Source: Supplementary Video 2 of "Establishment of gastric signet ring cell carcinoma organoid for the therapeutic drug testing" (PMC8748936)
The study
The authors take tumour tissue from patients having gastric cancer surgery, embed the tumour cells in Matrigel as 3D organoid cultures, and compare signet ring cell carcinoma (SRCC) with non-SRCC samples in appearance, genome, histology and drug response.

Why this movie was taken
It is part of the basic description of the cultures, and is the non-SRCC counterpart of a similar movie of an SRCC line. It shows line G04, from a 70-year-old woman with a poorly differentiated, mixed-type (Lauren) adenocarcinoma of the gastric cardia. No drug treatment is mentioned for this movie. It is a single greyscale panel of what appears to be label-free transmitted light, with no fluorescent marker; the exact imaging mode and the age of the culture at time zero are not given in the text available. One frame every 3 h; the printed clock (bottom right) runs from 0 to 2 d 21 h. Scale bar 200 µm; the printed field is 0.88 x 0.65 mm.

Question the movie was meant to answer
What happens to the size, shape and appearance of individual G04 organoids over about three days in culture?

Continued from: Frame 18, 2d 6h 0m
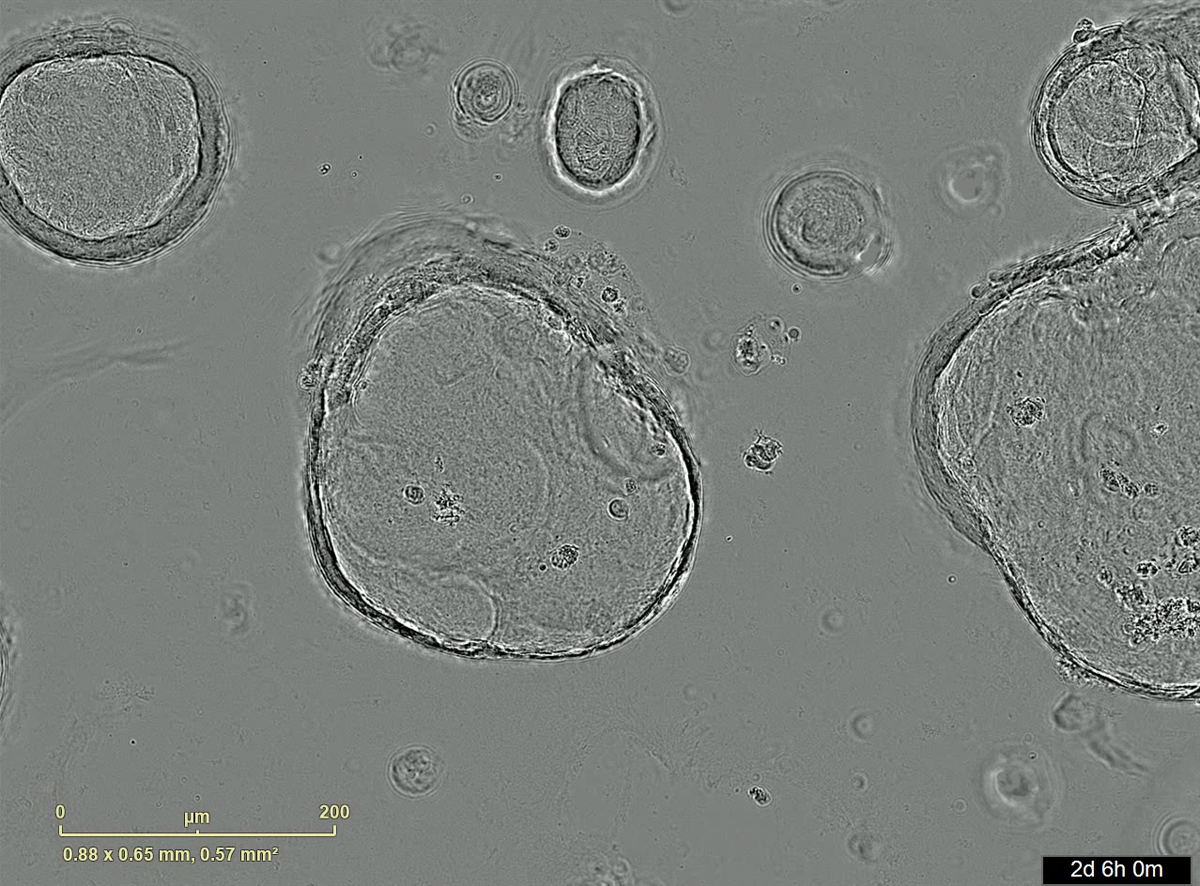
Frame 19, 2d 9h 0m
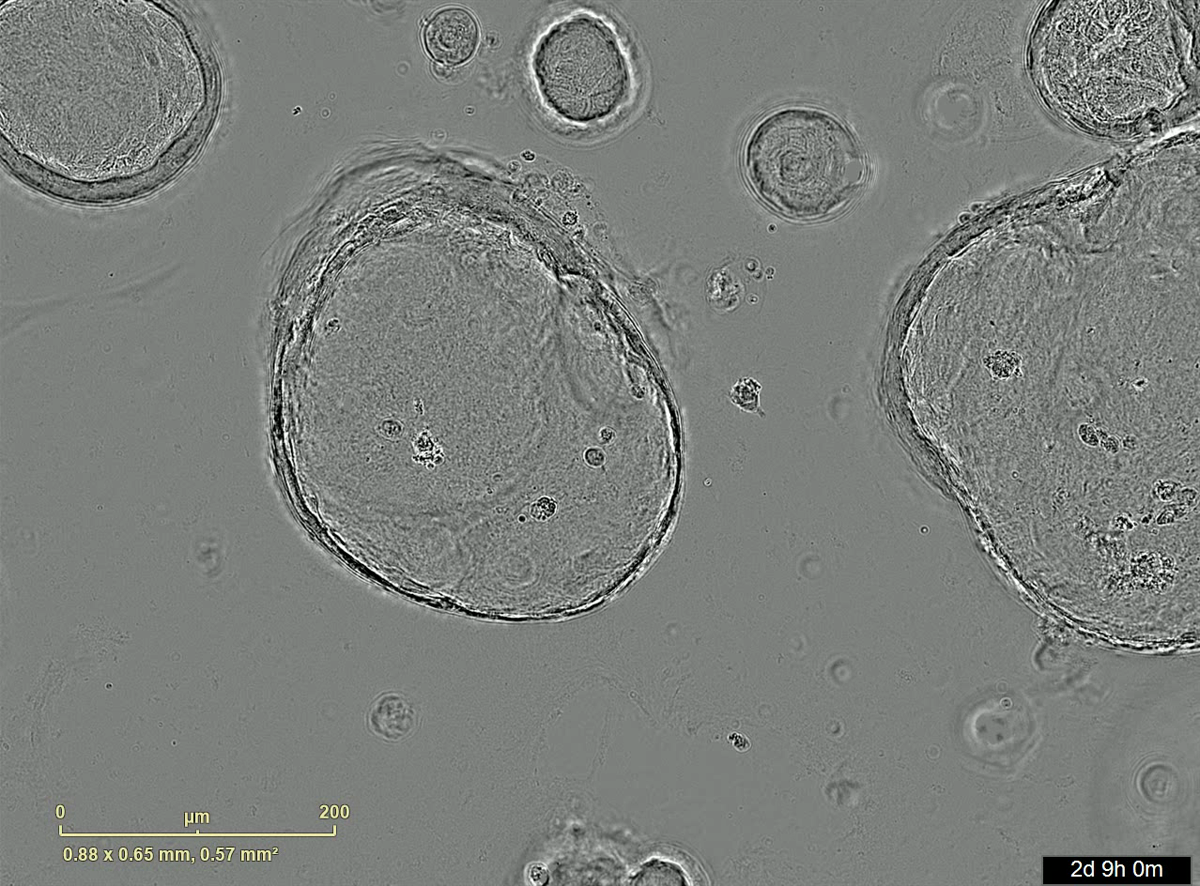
Fluid filling keeps inflating the central organoid, now on nearly every side. Allowing for drift, its left wall moves out about 10 µm and its base about 12 µm, with little change on the right, raising the width from about 288 to 302 µm. The flat, slightly notched base becomes a smooth curve, and the arc that enclosed the lower-left pocket is gone. If the partition tethered the wall there, its loss would let pressure round the base. Merging is therefore likely, although this edge could return with focus, as others have.

The right pocket's inner edge now runs down from a sharp wall notch and no longer closes below, suggesting a partly opened septum or fold. The shoulder still moves outward, keeping a broad granular band, so its spreading remains incomplete.

The compact bodies again separate slightly as the organoid grows, which fits attachment to its lining. The large edge organoid expands about 5-8 µm. The fused organoid beside it does not: its free edge draws in by roughly 10 µm and fine folds cross its interior, as if its lumen had partly emptied, though a different optical section is possible. Both ragged cells outside remain fragmented, supporting death.

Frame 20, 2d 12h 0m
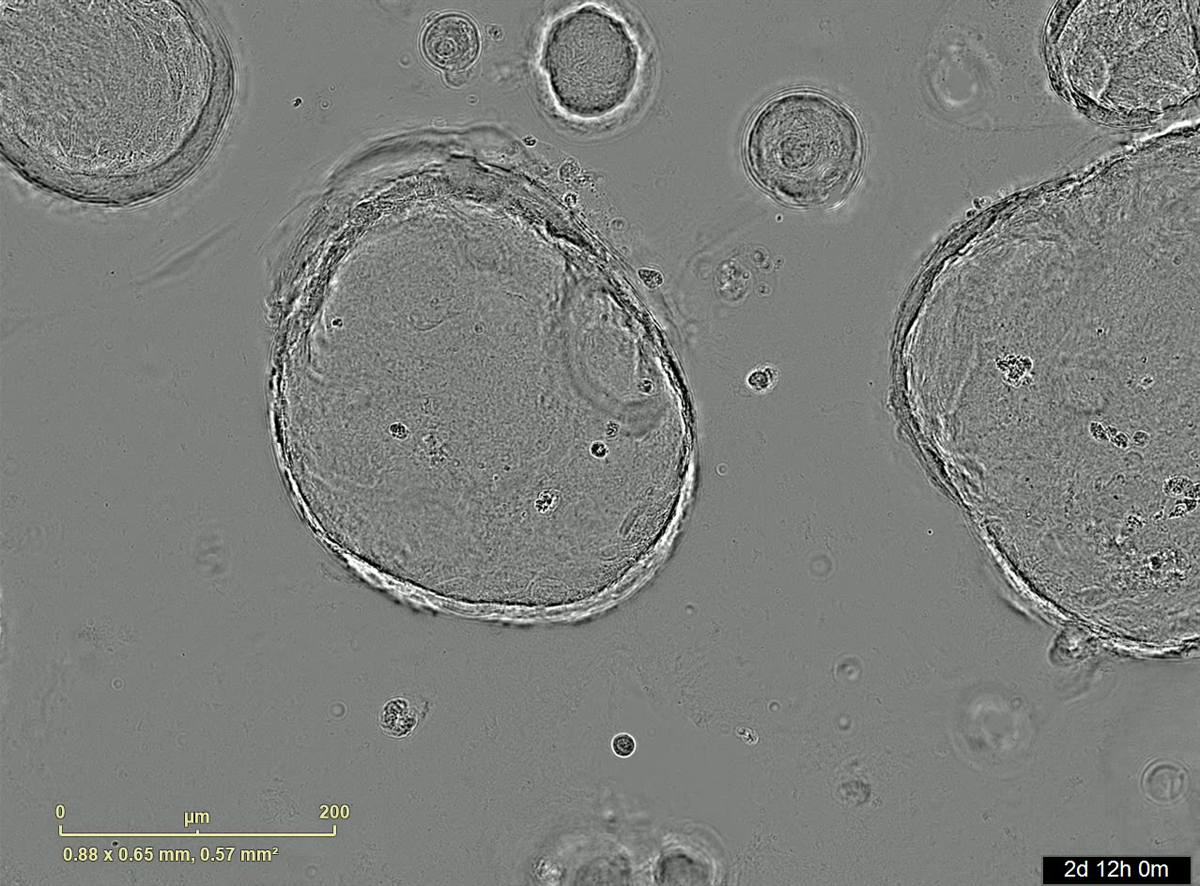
Fluid filling probably continues in the central organoid, but expansion is slower and again lopsided. Its width rises only from about 302 to 310 µm, while the granular shoulder and the lumen edge beneath it both advance roughly 10 µm and the base barely moves. The shoulder's band stays thick, so added cells may be maintaining it as it stretches. The brighter, wider-looking rim at the base is probably a focal change rather than wall growth.

The right pocket again has a rounded lower boundary, so the partly opened septum I suggested at 2d 9h was probably premature. The lower-left arc remains absent, modestly supporting merging there. The compact bodies no longer separate, so their attachment to the lining is less certain; one clump fades, through dispersal or focus.

The large edge organoid scarcely expands after allowing for drift, and the rounded part of the former spindle cell now lies against its wall. Outside the central organoid, a compact body stands out beside the right wall; it is probably the granular body left where the cyst lay, now in sharper focus, rather than a new arrival. The ragged pair between the two large organoids has drawn together into one compact body. Another small compact cell below the base could have migrated in or come into focus.

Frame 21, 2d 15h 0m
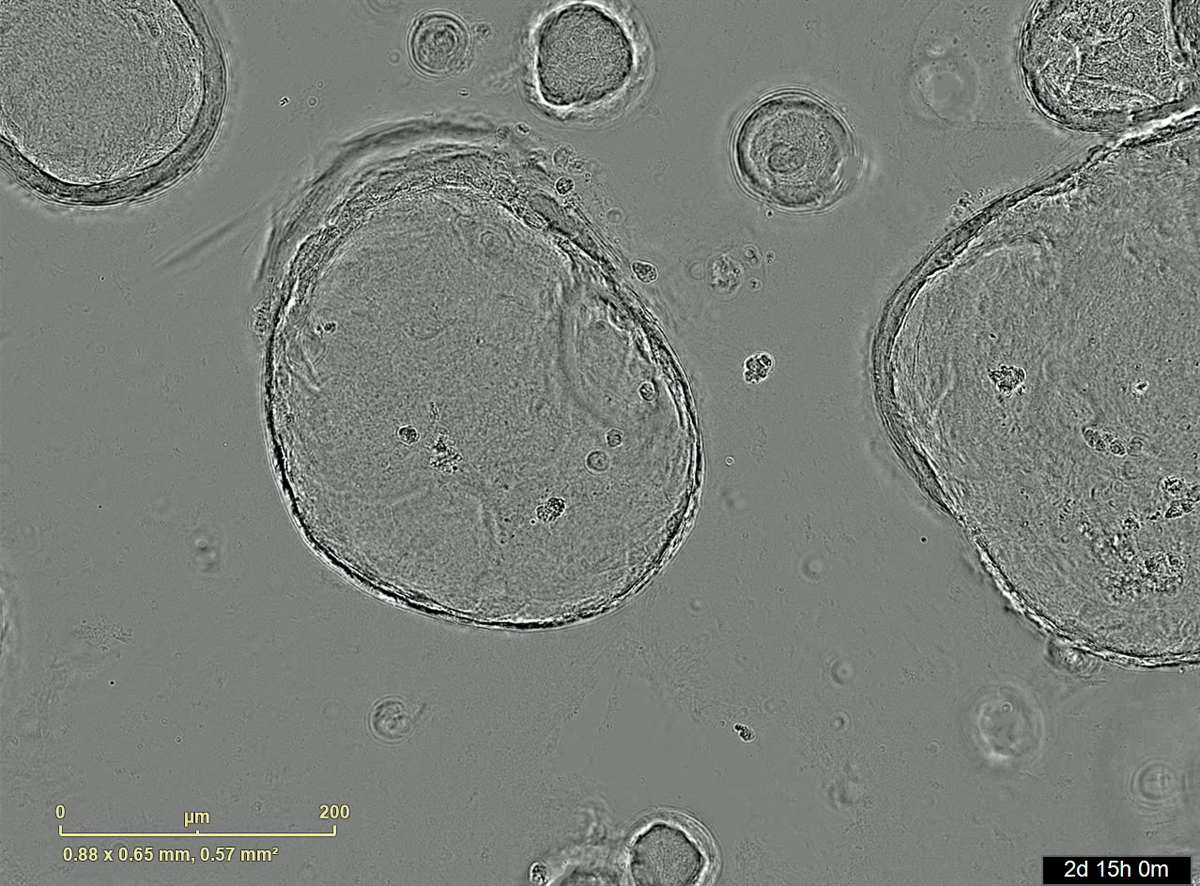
The central organoid is inflating again, from about 310 to 318 µm wide. Allowing for drift, the right wall accounts for most of this, moving out about 10 µm while the left hardly moves. The shoulder's lumen boundary rises about 11 µm but its outer edge only about 6 µm, so the granular band narrows modestly, consistent with fluid pressure spreading its crowded cells. The bright basal rim has become a thin dark line, confirming that its apparent thickening was focal.

The faded debris clump is distinct again, so it had not dispersed. The compact bodies shift together toward the expanding right side without separating, which favours floating over attachment. The right pocket persists, though its lower boundary is faint.

The large edge organoid resumes growth, about 6-7 µm at its side and base. Its touching upper neighbour, the fused organoid, moves outward by at least 10 µm, through refilling or displacement. Between the two large organoids, what remains of the formerly ragged cell pair has become a lobed cluster, which fits the death suspected earlier.

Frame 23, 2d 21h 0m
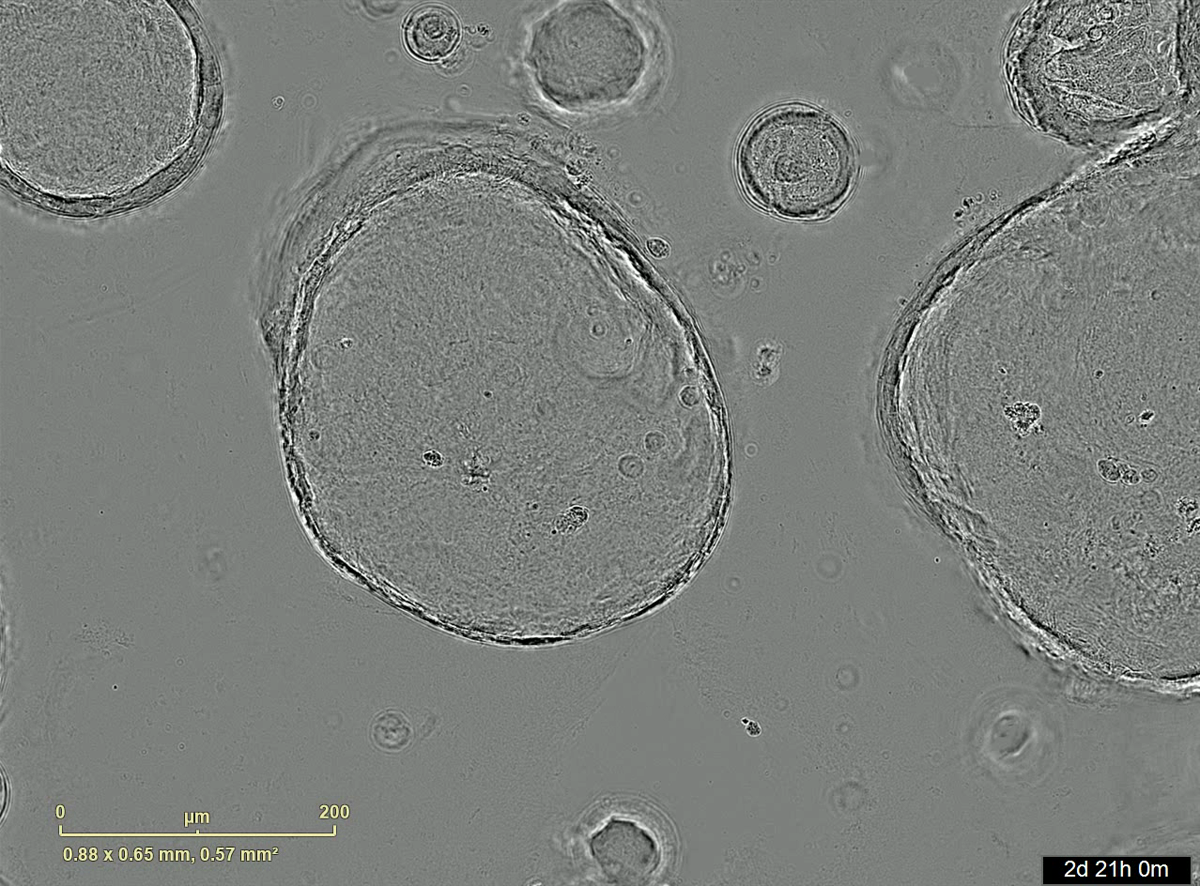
The central organoid is now shifting as much as inflating. It widens only from about 318 to 327 µm, mostly by 2d 18h. Then, allowing for drift, its right wall moves out, about 18 µm over the whole interval, while the thin left wall draws in about 9 µm. The granular shoulder stays put on the left, forming a small ledge, so it may be anchored to the gel. Its lumen boundary rises again, consistent with continued stretching. The compact bodies travel right and spread slightly, so floating versus attachment remains unresolved. The right pocket shrinks to a small rounded outline, probably through partition remodelling, though focus may contribute.

The large edge organoid expands mainly at its base, and its debris clumps shift that way. Outside, the lobed cluster becomes ragged pieces, supporting death.

Over nearly three days, the central organoid's longest dimension has more than doubled from about 140 µm as granular epithelium became a mostly thin-walled cyst. Lumen filling and merging dominate visibly; division probably adds wall area but is not resolved here.

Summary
G04 tumour epithelium probably pumps ions and water into internal lumens. Pressure, wall tension and cell supply then set its shape. At 0 h the central organoid was about 140 µm long, granular and apparently solid. Cavities opened along its lower flank by 9 h, and neighbouring lumens merged from 21 h to about 1d 12h. The organoid widened from about 172 to 226 µm between 21 h and 1d 9h and reached 327 µm by 2d 21h, mostly as a thin-walled cyst. One thick granular shoulder persisted. A two-chambered organoid lost its septum at 1d 6h–1d 9h and then enlarged as a single cavity. Neighbouring organoids also joined: a small one at the field edge flattened against the multilumen organoid at 1d 9h, shared its outer rim by 1d 15h and had no separate cavity by 2d 3h. The large edge organoid expanded with debris inside, which was never visibly cleared. Spindle cells extended and retracted in the gel, while several small cells fragmented and probably died, one after ballooning to about 40 µm. Division was not resolved, so its share of the growth is unknown. Several internal partitions came and went with focus, making individual merging events less certain than the overall trend. In other epithelial spheres, lumens likewise multiply and then fuse into one, driven by luminal pressure in MDCK and pancreatic spheres (PMC12238380).

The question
Many G04 organoids enlarge, round up and change from granular or multichambered bodies into smooth cysts. The movie answers this clearly for the central organoid: compare 0 h, 1d 3h, 1d 15h and 2d 21h. Its width more than doubles. Response varies between colonies: a sphere near the cyst grows from about 50 to 86 µm, whereas a smaller one stays near 40 µm. The answer for the population is therefore partial. Few organoids remain measurable, several leave the field or focus, and one optical section cannot give volume, cell number or death rate. Growth in outline also includes fusion, not only fluid filling and division. The behaviour is not peculiar to this non-SRCC line: in the companion movie of the SRCC line G06, a granular organoid about 125–135 µm across becomes a thin-walled cyst about 320 µm wide over the same time and takes in a touching neighbour, while others nearby stay granular. One field per line cannot show whether the two differ in degree.

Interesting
Cysts from a poorly differentiated tumour suggest that some cells retain apicobasal polarity and secretion. Hollowing is clear, but its mechanism is only probable. Staining ezrin, ZO-1 and F-actin would test polarity; blocking CFTR or the Na⁺/K⁺-ATPase would test fluid transport.

The central organoid's shoulder stays thick while the opposite wall thins. It could be a proliferative zone, a stiffer or anchored region, or tilted wall seen obliquely. The asymmetry is persistent, but I am unsure of its cause. EdU labelling, confocal stacks and beads in the Matrigel would separate these options.

Fusion between organoids is most convincing in the edge pair, where both outlines are in focus as the dividing wall is passed. The neighbouring cyst is a weaker case: it lies against the central organoid's upper right at 1d 15h, is a thin rim at 2d 0h and is no longer distinct by 2d 6h, when a pocket occupies that wall. It may have contributed the pocket, but a granular body from within its outline stays outside, so collapse or overlap at another depth is equally possible. In chick intestinal organoids, colliding neighbours fuse in Matrigel and a ROCK inhibitor prevents it (PMC6514079). Mixing differently labelled organoids, with and without ROCK inhibition, and imaging in 3D would show whether epithelia and lumens join, which would matter for clonal analysis.

